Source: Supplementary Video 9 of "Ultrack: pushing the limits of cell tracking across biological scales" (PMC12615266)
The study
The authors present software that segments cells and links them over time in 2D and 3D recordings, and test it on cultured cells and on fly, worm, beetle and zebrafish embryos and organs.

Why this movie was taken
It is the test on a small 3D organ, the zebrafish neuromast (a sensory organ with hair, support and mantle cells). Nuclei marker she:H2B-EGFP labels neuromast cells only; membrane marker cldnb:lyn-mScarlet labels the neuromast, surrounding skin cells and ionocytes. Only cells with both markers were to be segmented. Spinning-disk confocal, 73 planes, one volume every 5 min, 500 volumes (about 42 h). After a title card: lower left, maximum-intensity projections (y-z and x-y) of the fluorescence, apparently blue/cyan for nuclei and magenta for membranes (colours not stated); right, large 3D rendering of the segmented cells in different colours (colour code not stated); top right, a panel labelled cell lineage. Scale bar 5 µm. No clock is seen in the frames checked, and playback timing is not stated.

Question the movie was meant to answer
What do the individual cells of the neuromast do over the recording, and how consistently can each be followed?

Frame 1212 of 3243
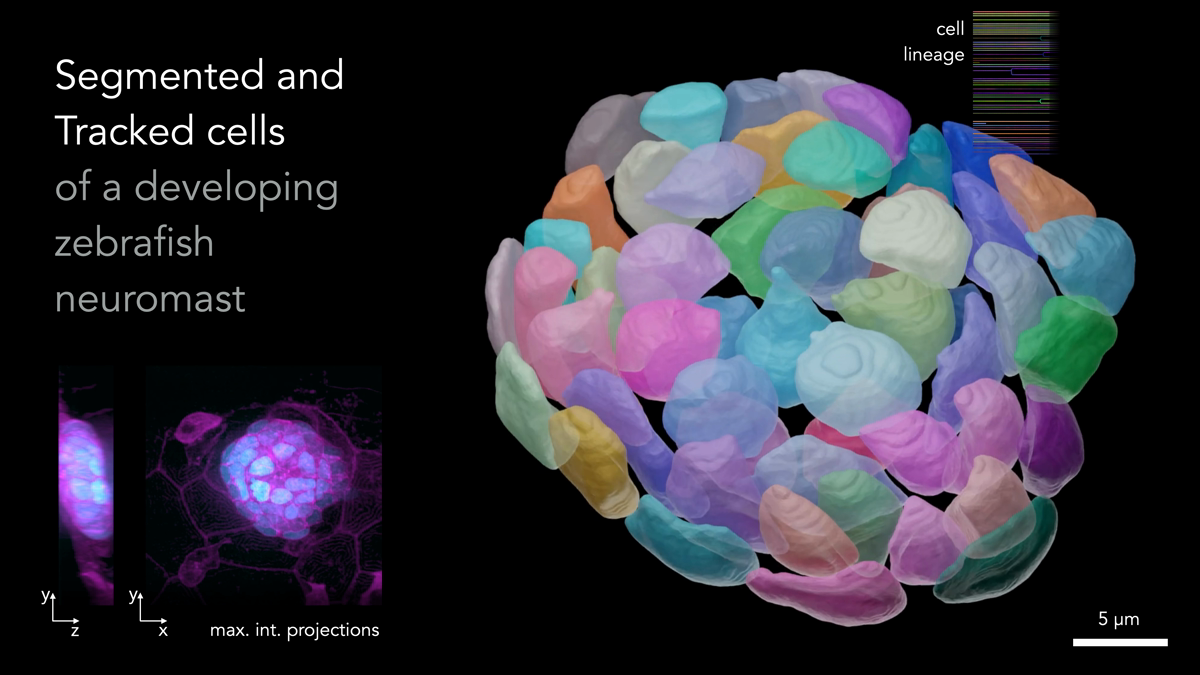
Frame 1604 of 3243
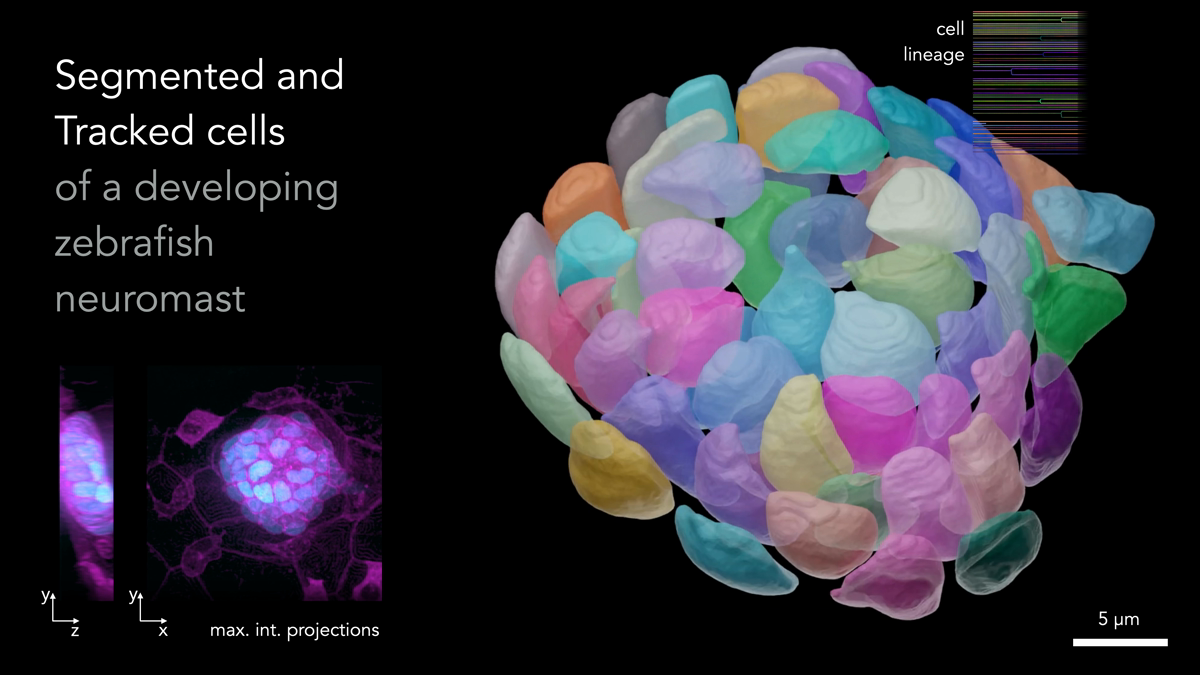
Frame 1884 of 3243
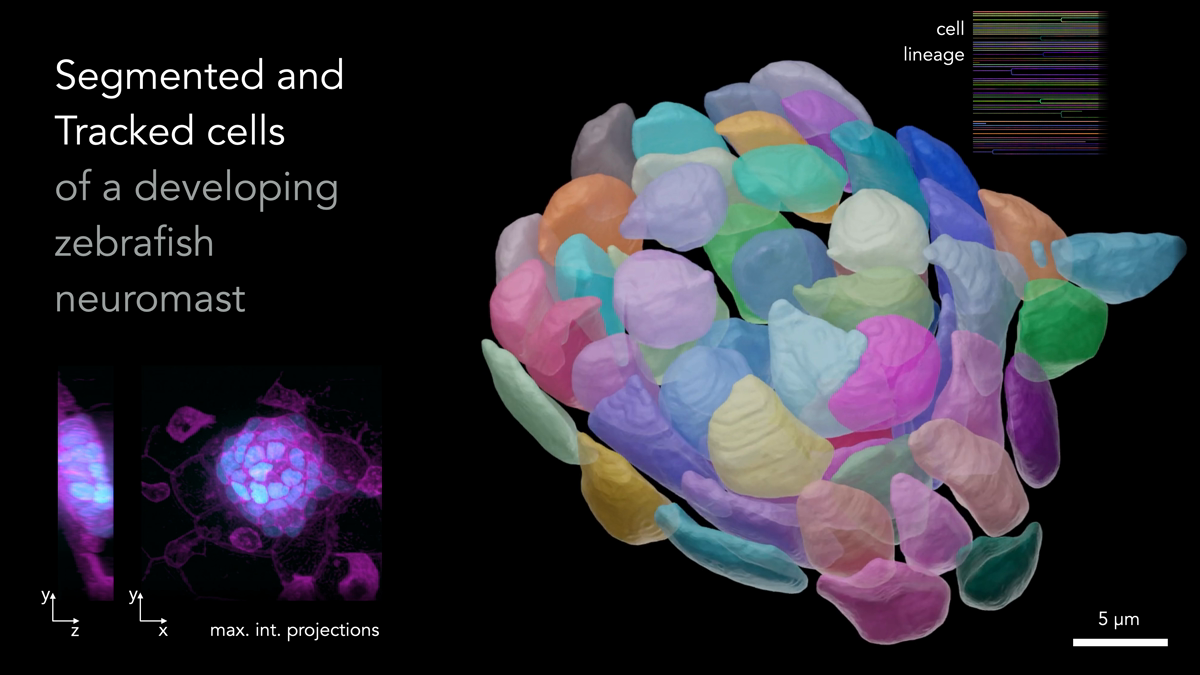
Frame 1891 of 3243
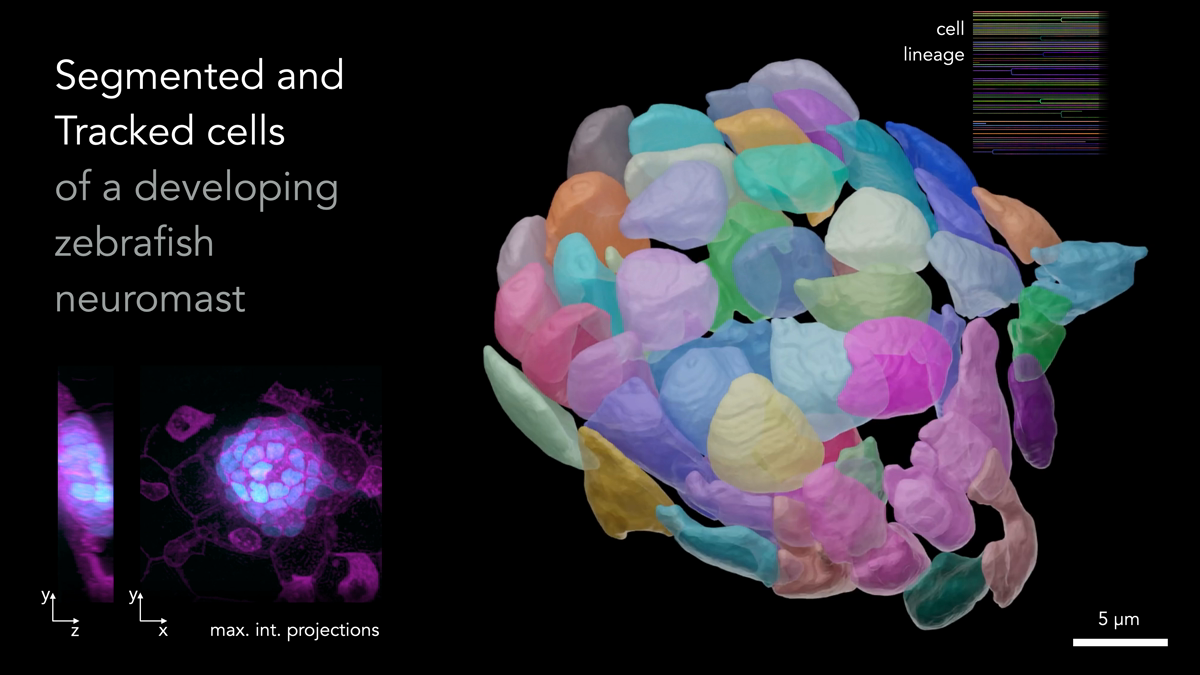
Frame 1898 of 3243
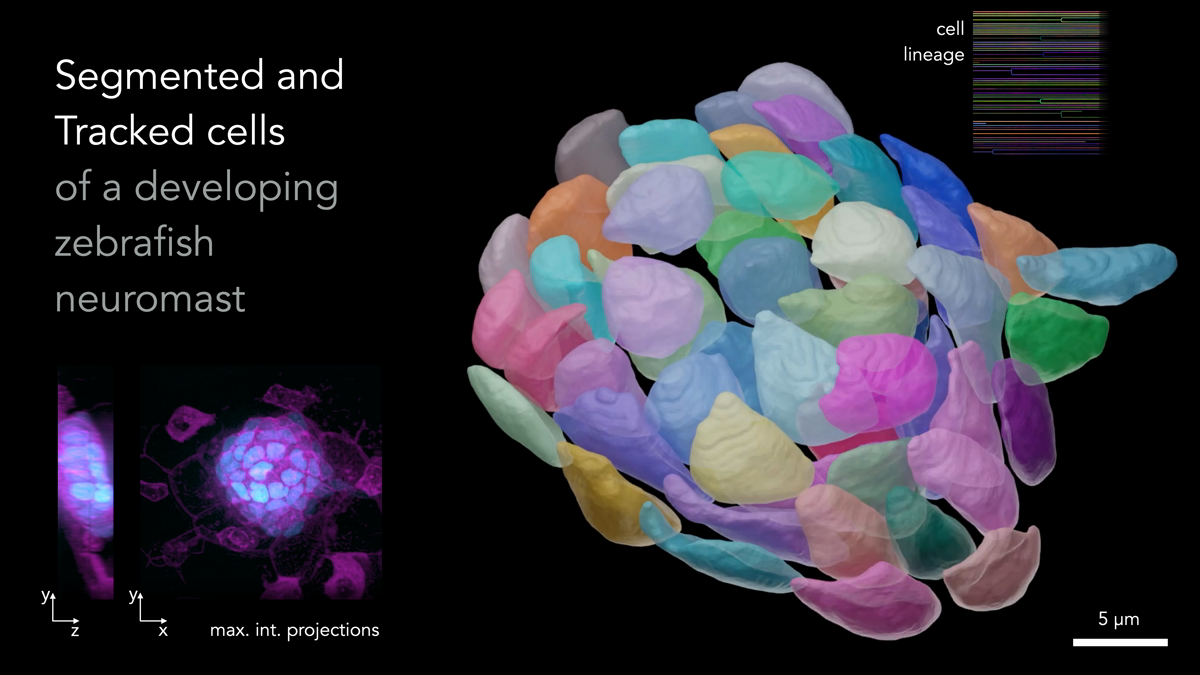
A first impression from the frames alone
Two newborn cells take core positions as two core tracks end. Seen: the pair born at about 16.9 h first sits just outside the core (frames 1450-1626). By frame 1714 the pair and the adjacent core bodies have moved inward. A bright core cell is gone by 1714 and the peaked cell by 1802, and no daughters appear. The two newcomers then stay as large, rounded core-like bodies to the end, separated by an older core cell. The notes treat the birth, the losses and the sliding as separate events, but the count is two in and two out. Inference A: a progenitor division supplied two hair-cell-like cells that joined the core, and two older cells sank, left or were extruded. Inference B: tracking passed every label along by one nucleus, so the newcomers' labels sit on old core nuclei. The nearly unchanged ring of bright nuclei and the lack of H2B-EGFP fragments favour B or cell sinking over death. Either reading matters: A would be turnover without visible apoptosis, and B would be a chained identity error that the track lengths hide.

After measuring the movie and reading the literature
Two core cells vanish near a newborn pair
In one zebrafish neuromast, two neighbouring central cells disappear about 40 minutes apart and a cell-sized hole briefly opens, hours after two cells born nearby had begun growing into the centre; one of the two losses is already shown in the paper as a cell death, and no link between the births and the losses is shown.

A neuromast is a small sense organ whose central cells can be replaced. The first reader saw two newborn cells join the centre as two central tracks ended, and asked whether this was turnover or a chain of swapped labels. Three tests that would settle it cannot be run here: a hair-cell marker, a death marker, and re-linking in the raw stacks. There is one organ and one event.

Births and losses are real label events. A mother at frame 1381 gives a magenta and a yellow daughter. The left magenta core cell is last seen at 1681 and the peaked cyan one at 1729, with no daughters. 'Replacement' is not supported. Much of the newcomers' growth precedes the first loss, their distance from the organ centre barely changes, and neither of the two takes a vacated seat.

Chained swapping is not supported either. Neither newcomer's label moves by a cell width in any of 54 steps. A hole opens in the raw nuclear signal in 6 of 490 samples, all at frames 1723-1759, and the rendering shows a 19 square micrometre gap at 1753. Against this, the box was chosen after seeing the hole, its mirror is often dark early in the movie, and the hole follows the second loss, not the first. The steady ring of bright nuclei proves nothing, since the dying cell has a dim nucleus.

The paper supplies the key for one of the two losses. Fig. 6c shows a 'Death' at t=255-266 beside a large dark space, in the volumes of the peaked cyan loss. The other loss, eight volumes earlier and adjacent, is probably also a cell loss, but this is inference. Imaging damage is a live rival to normal turnover.

The first loss is also where the published records conflict. The dendrogram ends, at t~250-253, a daughter of the other t~203 division, whose sister divides at t~448. In the rendering that lavender daughter vanishes for one volume, returns enlarged and persists, whereas the old magenta core cell disappears. I cannot tell which is right; the mapping rests on division times. If the tree is right, 'two core cells out' becomes one.

Paired births and inward addition are known (PMC7806267, PMC5903862), and turnover is stated in an abstract. What is left is a second adjacent loss, a measured transient gap and a bookkeeping conflict: a modest new case of a known process.

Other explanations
1. Chained shift of all labels by one nucleus (about 3%). For: bright nuclear ring nearly unchanged. Against: 0 of 54 steps of a cell width for either newcomer and a raw-signal hole. The ring is not a valid test, because the dying cell has a dim nucleus that a maximum projection can hide.
2. Local identity conflict at the first loss, 1 of 2 losses (about 60%). The lavender cell is a daughter of the OTHER t~203 division; its crimson sister divides at t~448. At 1687 lavender drops to 242 px (the crop shows no lavender body, so the remnant is probably a neighbour of similar colour) and magenta is gone. At 1693-1699 a large lavender body fills the space (8.4k px at 1699 vs 4-6k before), then lavender persists. The dendrogram instead ends the sister of the branch dividing at ~448, at t~250-253, with no other end there except the Death line at ~259-261. Tree and rendering disagree; I cannot say which is right. If the tree is right, the first loss is a newborn non-core cell and the count becomes one core cell out, not two. Against: mapping of tree lines to rendered cells rests on division times, not on labels or matching colours.
3. Sinking or leaving the segmentation without death (about 15% first cell, under 5% second). 3D labels should follow a sunk cell, but a dim cell can be missed.
4. Damage from 42 h of imaging or mounting instead of normal turnover (about 20%). Fits two near-simultaneous neighbouring losses; no unilluminated control, not testable.
5. Causal replacement of old by new (about 7%). One event; growth precedes loss; seats differ.

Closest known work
Nearest: PMC12615266 (opened), same recording: publishes 1 of the 2 losses as death and plots the births. Left as new: the second, adjacent loss, the transient hole measurement and the tree/rendering conflict.
PMC7806267 (opened, passages): precursors divide into two hair cells that rock and may swap places. Same: paired birth. Differs: reporters, no deaths in passages read.
PMC5903862 (opened, passages): sustentacular progenitors regenerate hair cells centripetally. Same: inward addition. Differs: imposed damage. It cites Williams & Holder 2000, 'Cell turnover in neuromasts of zebrafish larvae' (not opened), probably the closest precedent.
PMC4571094 (opened; only reference entries matched): repeated regeneration after damage.
PMC12190914 (opened, passages): BrdU-labelled support and hair cells in growing neuromasts; no live loss.
PMC8416761 (abstract only): hair cells turn over during homeostasis.
PMC10905750 (abstract only): 3D shape separates hair from support cells.

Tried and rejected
Whole-core hole metric with median threshold: missed the hole seen by eye at 1735 and gave larger values elsewhere (e.g. 22.7 um2 at 2797), so it failed as a detector. Replaced by a box placed after seeing the hole, which is a post hoc choice; over the whole movie it fires only at this event (6 of 490), but its mirror fires often early on. Affine fit of projection to rendering: 0.917 direct vs 0.896 mirrored, too close and too rough to name nuclei. Pale and peaked cyan colour tracks merged and were dropped; the left magenta trace after 1687 picked up lavender. Membrane projection saturated; y-z panel cropped, no depth answer. A purple body appears for one sample at 1729 in the gap, probably a spurious segment. No frozen frames in the event window.

